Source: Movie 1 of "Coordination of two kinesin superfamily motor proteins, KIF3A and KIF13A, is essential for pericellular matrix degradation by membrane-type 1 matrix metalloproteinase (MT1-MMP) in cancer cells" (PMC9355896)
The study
The authors ask which kinesins, motor proteins that move cargo along microtubules, take part in the intracellular transport of MT1-MMP, a membrane-bound protease that degrades extracellular matrix. They use HT-1080 human fibrosarcoma cells, with siRNA knockdown, matrix degradation and invasion assays, and live imaging of tagged proteins.

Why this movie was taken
It belongs to the live imaging of individual candidate kinesins together with MT1-MMP. A living HT-1080 cell, seeded on a gelatin-coated glass-bottomed chamber, transiently expresses MT1-RFP (red, RFP-tagged MT1-MMP) and KIF13A-GFP (green, a GFP-tagged kinesin-3 family motor). No siRNA or drug is described for this movie. Single panel, two-colour merge, confocal microscopy at 37°C; one image every 3 s, 62 frames, no clock printed. Scale bar 22 µm.

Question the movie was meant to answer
How are the MT1-RFP and KIF13A-GFP signals distributed in the living cell, what shapes do they take, and do they move, where, and in what relation to each other?

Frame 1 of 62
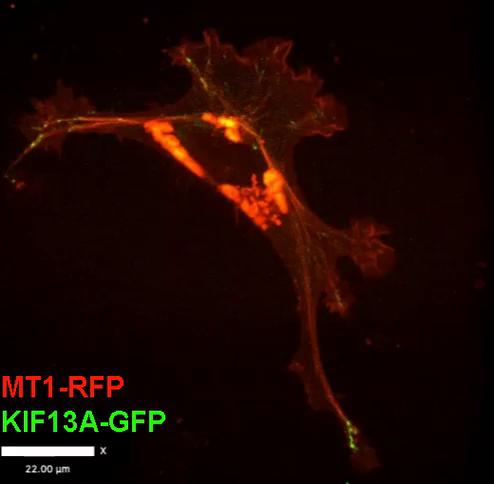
This HT-1080 fibrosarcoma cell must carry MT1-MMP, a transmembrane protease, to the surface, where it can cut matrix such as the gelatin beneath. From other work, MT1-MMP is made in the ER, passes through the Golgi, is repeatedly endocytosed, and either returns to the surface or goes to lysosomes. Microtubules mostly point their plus ends outward, and kinesin-3 motors such as KIF13A walk toward them; KIF13A is known to pull tubules from recycling endosomes. The movie asks whether motor and protease share moving carriers.

The cell is spread into a ruffled lamella and several long processes. Most MT1-RFP is held in swollen compartments packed around the unlabelled nucleus, probably Golgi or endolysosomal stores enlarged by overexpression. MT1-RFP also outlines the ruffling edges, so some has reached the plasma membrane, and it lines thin, long tracks in the processes, as expected for tubular carriers along microtubules. KIF13A-GFP is concentrated near the process tips, fitting a motor that accumulates at plus ends, with fine threads in the lamella. The two signals overlap on linear structures in the processes; overlap in the brightest perinuclear stores is less certain, since strong RFP signal could saturate or bleed through. One frame cannot show transport or its direction.

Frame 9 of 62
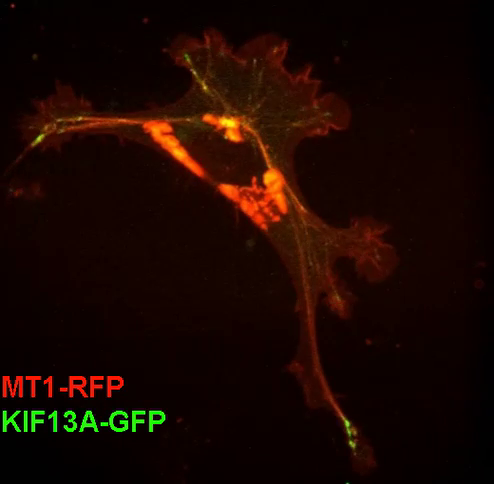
Over these 24 s the cell's periphery remodels while its central MT1-MMP stores stay put, so any traffic is carried by a small, mobile pool. The swollen perinuclear compartments keep their shape and position. Around them, MT1-RFP-lined membrane at the lamella margin and on the side process pushes out into smooth, rounded lobes where there were ruffles, probably driven by actin polymerisation; this does not by itself show delivery of new protease.

A KIF13A-bright spot at the edge of the nucleus stretches and slides about 2 µm toward the nearest store in 12 s, then vanishes, as expected of a carrier on a microtubule. In the lamella, threads carrying both labels run radially and change in detail. At the left process, the tip's KIF13A cluster brightens, compacts and moves about 2 µm toward the cell, at under 0.1 µm/s. That is slow for a motor run, so the retracting tip may be dragging it back. The two outermost KIF13A spots go the other way: they shift about 2 µm off the tip together with a small MT1-RFP body, then dim. They seem to belong to that outlying patch, perhaps membrane left behind.

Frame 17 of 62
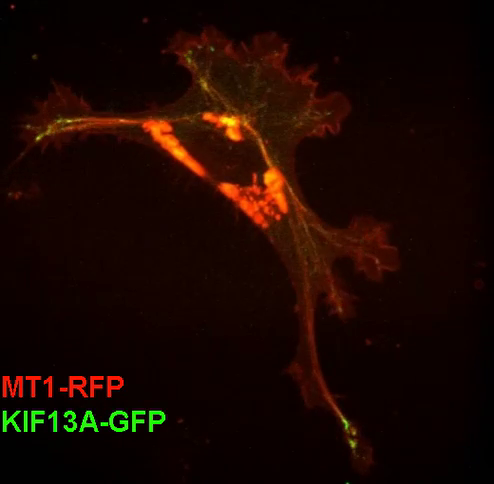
KIF13A carriers now converge within the left process, so its peripheral accumulation is a dynamic pool rather than a fixed deposit. A bright double-labelled cluster on the shaft slides about 3 µm toward the tip in roughly 24 s, near 0.1 µm/s, as plus-end-directed transport would predict if the microtubules point outward. The tip cluster, which had been moving cellward, stops and dims in place. What becomes a beaded line along the shaft is therefore at least partly supplied from the cell side, not only spread back from the tip. In the nearest corner of the lamella, a single streak gives way to several separate spots close to the margin. In the long lower process, the KIF13A chain parts into a shaft-side group and a terminal group without leaving the end.

Fine threads carrying both labels shift and rearrange in the lamella, while one bright double-labelled spot stays on its track, so not all shared structures are moving. MT1-RFP lines become clearer running into the branched side process, consistent with tubules extending there or coming into focus. Most perinuclear stores hold their place, but the networked one separates into rounder bodies, perhaps endolysosomes remodelling. Some smooth lobes ruffle again, showing cycling of the edge.

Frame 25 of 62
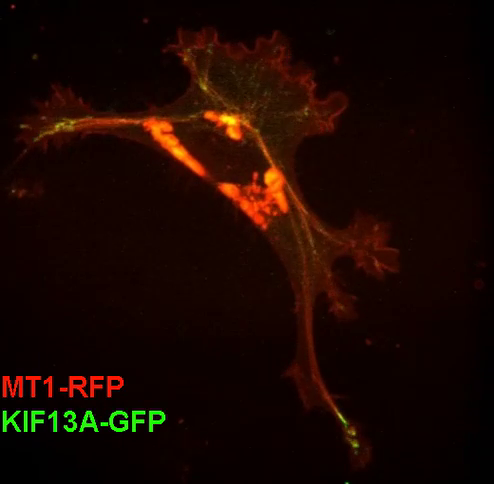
The cell keeps motor and protease together on changing linear carriers, with no net delivery from the large central stores visible. In the lamella, fine threads carrying both labels now fan more clearly from the store beside the nucleus, while a bright double-labelled track toward the near corner persists at a fork. Below the nucleus, MT1-RFP threads become fewer and better defined, consistent with tubules sliding together along bundled microtubules, or with a focus change.

In the left process, the tip cluster of KIF13A fades where it stands while a streaky, double-labelled cluster brightens farther back, so the weight of the signal shifts cellward. Carriers leaving the tip, microtubule shortening or loss of focus could explain this. In the long lower process, the terminal KIF13A holds its place, but the shaft-side group becomes a thin line and moves about 2 µm toward the cell in 24 s. Dynein-driven return would fit; at this speed, microtubules or membrane sliding back would too. The process end also draws in slightly.

The rounder bodies at the lower corner of the networked store do not clearly rejoin it. They shrink or disperse, so that corner is slowly losing material. One lamellar lobe thins to a curled, MT1-RFP-lined rim, probably a membrane fold.

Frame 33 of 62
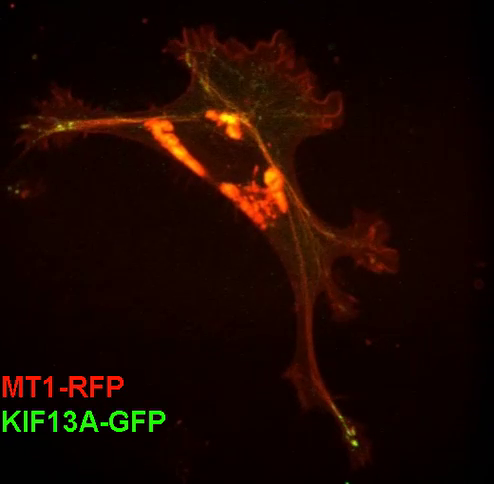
The cell's linear carriers keep turning over, and one now links the central region to the lamella's edge. The dense radial fan in the lamella gives way to fewer, longer threads, and by the end a thin line containing MT1-RFP runs from beside the perinuclear store almost to the curled lobe. A double-labelled spot near that margin fades over the same period. A tubule growing or sliding along a microtubule would fit, but several short carriers aligning on one track would look similar, and fusion with the surface is not shown.

The bright spot at the fork elongates along its track and dims a little without leaving the fork, so it looks more like a junction where carriers gather than one travelling vesicle. KIF13A in the left process tightens into spots within its earlier streak; in the long lower process the line behind the tip fades and the terminal spot brightens, consistent with tipward gathering or focus change. On the patch beyond the left tip, paired KIF13A spots become bright again.

The large MT1-MMP stores remain in place, but the finger on the networked store begins to stretch away over the nuclear region, its tip rising about 1 µm and its base thinning to a neck. This could be a tubule being pulled out.

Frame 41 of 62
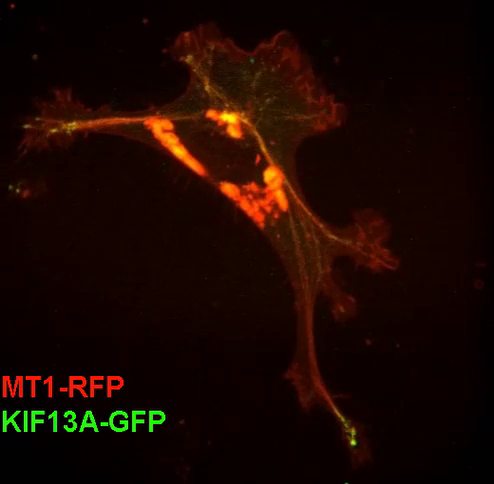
The cell now sends a carrier holding both motor and protease outward, the clearest directed movement so far. In the lamella, a short double-labelled streak brightens on a radial track and its front advances about 3 µm toward the margin in 12 s, near 0.3 µm/s, before breaking into beads. MT1-MMP vesicles in macrophages move at about 0.35 µm/s (PMC10494930), so microtubule transport or tubule growth is likely; which motor drives it is not shown. A round KIF13A spot nearer the margin carries little MT1-RFP, so the two can separate, although similar drifting material outside the cell makes its identity uncertain. In the long lower process, a spot behind the tip also slips about 2 µm tipward.

A small piece of the MT1-MMP store separates too. The finger on the networked store draws away about 3 µm over the nuclear region, and a gap divides them from about 102 s. It has no more KIF13A-GFP than the store it left, so it could be an endolysosome pulled by another motor or a tubule that broke. A small MT1-RFP spot also appears beside the store's lower edge.

Double-labelled threads sharpen below the nucleus and into the branched process, and the line to the lamella's edge persists. The curled lobe collapses back into ruffles.

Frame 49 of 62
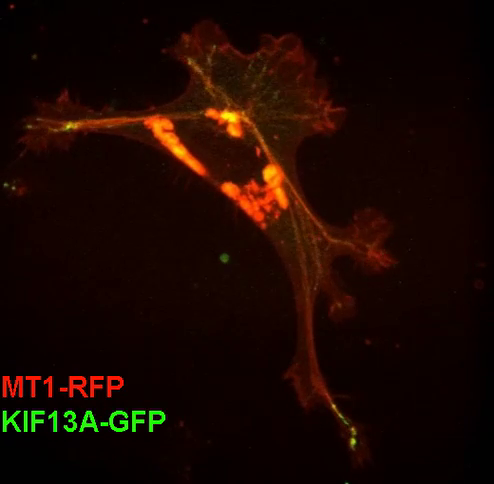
The cell's KIF13A carriers now behave differently in its two long processes, so peripheral accumulation is not one uniform outward flow. In the long lower process, a double-labelled streak lengthens from behind the terminal spots about 3 µm back along the shaft, reversing the recent tipward slip, while the end spots remain. A tubule lengthening or carriers moving toward the cell body, probably by dynein, would fit. In the left process, scattered spots condense early into one compact cluster on the MT1-RFP track and stay there.

In the lamella, the isolated KIF13A spot near the margin disappears. Where the streak recently moved outward, a branched line carrying both labels forms and reaches toward the margin before breaking up, so the same radial route is used again. Near the corner, the double-labelled fork straightens into a more continuous beaded track, suggesting carriers realigning along microtubules.

The detached MT1-MMP body keeps moving, another 2 µm or so, which makes a focus flicker unlikely. It travels across the nuclear region toward the bundle that joins two of the stores, not toward the cell's edge, and still shows little KIF13A. This looks like movement between central compartments. The large stores remain anchored.

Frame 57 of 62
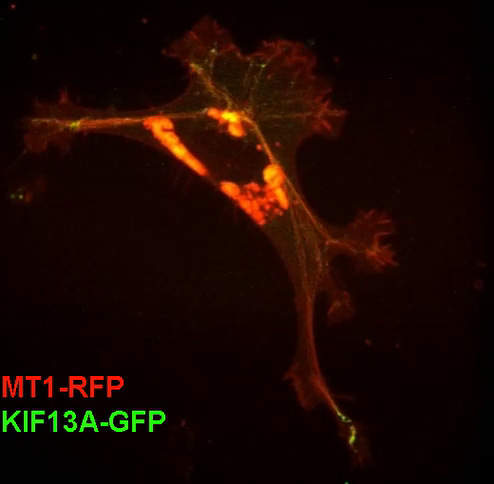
The cell again gathers KIF13A carriers near the lamella margin, this time on tracks that can be followed back toward the store beside the nucleus. Two radial lines carrying both labels, one faint, sharpen over the interval. At the end a compact KIF13A-rich streak, which also holds MT1-RFP, brightens between their outer ends just behind the edge, so a carrier may be crossing from one track to the other. I cannot follow it along the whole path from the store. The corner track, recently straight, bends and separates into strands, probably as its microtubules or tubules shift.

In the long lower process, the KIF13A streak shortens toward the tip early on, while the terminal spots join into a curved line. After the preceding extension toward the cell, this reads as back-and-forth movement rather than steady flow either way. The left cluster dims and sits about 2 µm farther back, and a separate bright spot on that shaft moves toward the cell body by a similar distance.

The detached MT1-MMP body slows, rounds up and comes to rest beside the bundle joining the stores, which hold their place. Meanwhile the corner lobe spreads outward, while the branched process grows finger-like ruffles lined by MT1-RFP.

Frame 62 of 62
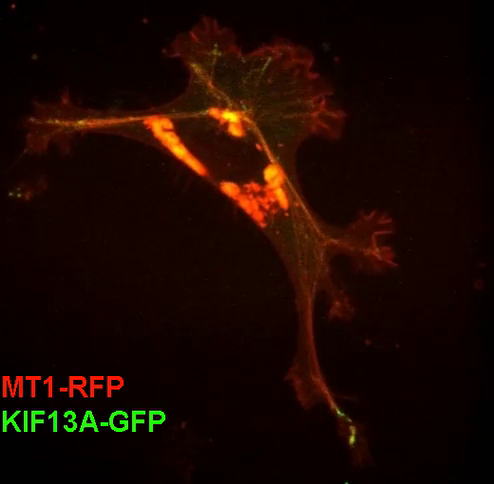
The cell extends a KIF13A-rich carrier toward its lamella margin. The compact streak near the edge first holds its place, then over the last 9 s a thin line grows outward from it along the radial track, by about 2 µm, until its outer end lies just behind the margin; MT1-RFP is present along it. A tubule pulled toward microtubule plus ends would fit, as would carriers spreading outward along one microtubule. The two lines behind it become less continuous. The left cluster disperses into a line overlapping MT1-RFP, so its compact state was temporary. In the long lower process, the terminal signal becomes shorter and straighter, still with a streak behind it.

The large MT1-MMP stores and the detached body stay put as the margin ruffles. Across the movie, motor and protease share changing linear carriers that move both outward and cellward, mostly by a few micrometres. KIF13A is relatively stronger at the periphery, but nearly all the peripheral KIF13A structures also show some MT1-RFP. This supports shared traffic, without showing that KIF13A drives it or delivers protease to the surface.

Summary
This HT-1080 cell keeps most MT1-MMP in large stores around the nucleus, while a smaller pool occupies thin linear carriers and ruffling margins. From other work, kinesin-3 motors walk toward microtubule plus ends, mostly outward; KIF13A-GFP near process tips from 0 s fits this. The large stores barely move over 183 s, but a finger of MT1-MMP material stretches from the networked store from about 84 s, separates by 102 to 108 s and travels about 7 µm across the nuclear region before stopping near 165 s. The networked store's lower corner also slowly loses material.

Carriers move both ways. In the left process, the tip cluster moves about 2 µm cellward by 24 s while a shaft cluster slides about 3 µm tipward by 48 s; they give way to one cluster, compact by 144 s, that dims farther back. In the long lower process, a shaft-side streak goes cellward, tipward and cellward again. In the lamella, a double-labelled streak advances about 3 µm outward between 105 and 117 s, and a KIF13A-rich line grows outward at the end. Margins ruffle, smooth and spread, probably through actin. Where carriers originate and whether they fuse is not shown.

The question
The movie answers most of it. MT1-RFP occupies perinuclear stores, margins and linear tracks; KIF13A-GFP forms spots, streaks and threads concentrated near process ends. They overlap on linear structures in the processes and lamella (frames 1, 17, 39 and 49). KIF13A is relatively stronger at the tips, yet nearly all its spots there also show MT1-RFP. Overlap in the brightest stores is uncertain because of possible saturation or bleed-through. A few shared carriers can be followed: outward in the lamella near 0.3 µm/s (frames 36 to 40), tipward in the left process near 0.1 µm/s (frames 8 to 16), and cellward elsewhere. No single direction dominates. The movie supports shared carriers, not KIF13A-driven transport or surface delivery. In other cells, overexpressed KIF13A appears to stabilise long recycling tubules (PMC9081326), so their prominence here may partly reflect the construct.

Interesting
1. A small patch beyond the left process carries MT1-RFP and two KIF13A spots. At the start these sit at the thin tip; by 24 s they have moved about 2 µm off it with the patch. They dim, then brighten again from about 78 s, keeping their spacing as the patch sways. The cell may have left a membrane remnant during retraction, moving in and out of focus. Moderately unsure: a faint tether or a neighbouring cell could explain it. Test with a membrane dye, z-stacks and longer imaging, then look for gelatin loss beneath it.

2. The shared carriers reverse, and their cellward drift in the processes is mostly under 0.1 µm/s, slower than the outward streak. KIF13A and dynein may pull against each other, or retracting microtubules and membrane may carry motors back. The directions are fairly clear, the cause is not. Test by imaging labelled microtubules with both proteins at low expression, faster, with and without dynein inhibition.

3. The detached MT1-MMP body travels at roughly 0.1 µm/s with no more KIF13A than the store it left, hinting at a pool moved by another motor. Separation is clear but seen once, and its identity is unknown. Test with Golgi and LAMP1 markers in z-stacks, then inhibit dynein or depolymerise microtubules.

